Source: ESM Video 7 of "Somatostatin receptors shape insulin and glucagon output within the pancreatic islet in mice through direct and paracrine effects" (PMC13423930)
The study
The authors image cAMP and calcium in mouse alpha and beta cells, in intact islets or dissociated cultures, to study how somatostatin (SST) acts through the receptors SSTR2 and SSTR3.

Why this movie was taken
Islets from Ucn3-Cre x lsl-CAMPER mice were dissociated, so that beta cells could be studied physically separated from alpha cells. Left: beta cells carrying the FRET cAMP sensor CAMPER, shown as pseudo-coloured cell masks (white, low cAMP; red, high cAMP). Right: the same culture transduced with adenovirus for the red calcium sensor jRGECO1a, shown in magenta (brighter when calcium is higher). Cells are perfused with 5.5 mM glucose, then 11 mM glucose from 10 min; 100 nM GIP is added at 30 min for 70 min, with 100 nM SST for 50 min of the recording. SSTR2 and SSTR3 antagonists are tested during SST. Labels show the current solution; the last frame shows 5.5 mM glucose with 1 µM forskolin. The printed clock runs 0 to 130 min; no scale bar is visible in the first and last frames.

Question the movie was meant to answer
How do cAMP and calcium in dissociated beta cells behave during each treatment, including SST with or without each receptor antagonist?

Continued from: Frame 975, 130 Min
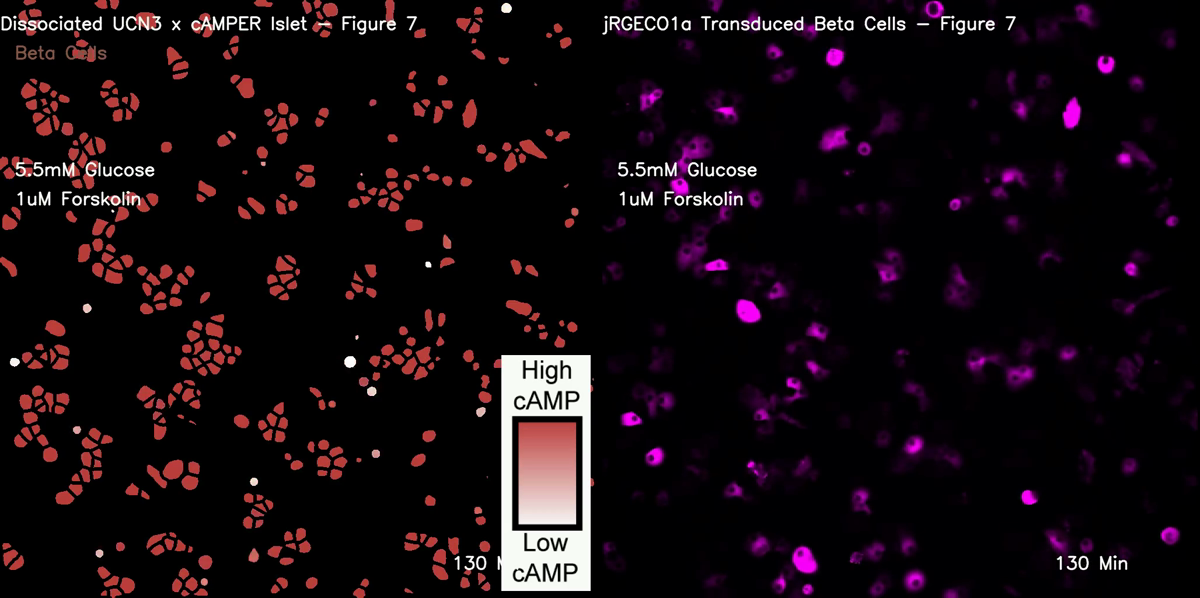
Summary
Dispersed beta cells run two partly separate signals: calcium follows electrical activity, while cAMP reflects adenylyl cyclase balanced against phosphodiesterases. At 5.5 mM glucose about a fifth of responsive cells are high at any moment. After 11 mM glucose, calcium rises in two shared waves (14 and 18 min), then pulses in local groups, probably through cycles of KATP closure and calcium-channel opening; cAMP stays mostly low. GIP raises cAMP almost everywhere by 34 min, probably through Gs, without holding calcium up. SST reverses most of this by 44 min, presumably through Gi, and calcium dips briefly across the population. SSTR3 antagonist restores high cAMP by about 54 min with a shared calcium surge near 53 min, followed by short, fast pulses; cAMP falls partway back by 64 min after washout. SSTR2 antagonist gives no net cAMP rise (72-77 min), but cAMP drops quickly when it leaves (82-84 min). cAMP rebounds modestly after SST removal (96-102 min) and is low without GIP by 105 min. KCl raises calcium in most groups (123 min), with a smaller, later cAMP rise; forskolin then drives cAMP to the top of the scale (128 min).

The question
The movie answers the cAMP part fairly clearly. SST lowers GIP-raised cAMP in most beta cells (36 versus 44 min); SSTR3 blockade restores it fully (54 min), and SSTR2 blockade does not raise it above its prior level. With cells dispersed, SST probably acts directly. This agrees with mouse islets, where SSTR3 but not SSTR2 antagonism blunted SST's suppression of insulin secretion [PMC10478741]. The order of drugs was fixed and GIP's effect was waning, and the fast drop when SSTR2 antagonist leaves suggests a smaller SSTR2 role. In the authors' intact islet (ESM Video 6), where SSTR2 blockade came first, cAMP also rose after it.

For calcium, SST causes a partial dip of nearly a fifth that mostly recovers by 47 min; pulses continue and slow in a well-resolved pair. SSTR3 blockade lifts calcium in about half of the responsive cells for two to three minutes; SSTR2 blockade brings no shared change. Pulse heights decline gradually through the recording, possibly from sensor loss, so late levels should not be compared with early ones. KCl and forskolin show that both signals could still respond.

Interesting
1. SSTR3 blockade triggers a calcium surge (53 min), then pulses shorten from about 1.7 to 0.7 min and lengthen again after washout. Equally high cAMP under GIP alone did neither, so SSTR3 may also act on excitability without cAMP; in mouse beta cells Gi/o receptors hyperpolarise through the sodium-potassium ATPase [PMC9617941]. Confidence is high for the change, low for the mechanism. Test the antagonist without SST and in SSTR3-deficient cells, to exclude off-target effects, and with ouabain.

2. SSTR3 controls cAMP across the cell body (52-64 min), although in beta cells it is mainly ciliary [PMC10478741]. cAMP can diffuse between cilium and cytosol, and SST lowered it in both [PMC11914567], but so small a compartment may not suffice; some SSTR3 may lie elsewhere. Confidence in location is low because cilia are not visible here. Test in cilia-deficient beta cells.

3. cAMP declines while SSTR3 is still blocked (54-61 min) and rebounds weakly after SST leaves. GIP receptors may desensitise, as reported after prolonged agonist exposure [PMC11786100]. Confidence is moderate, since forskolin shows the cyclase and sensor still work. Test with GIP alone for 70 minutes and reversed antagonist order, which would also test SSTR2.

4. KCl is followed by a cAMP rise lagging calcium (123-125 min), although an equally large glucose response brought none. Calcium-sensitive cyclases may need sustained depolarisation, or pH may affect the sensor. Confidence is low to moderate. Test with calcium-channel blockers and a cAMP-insensitive CAMPER control.

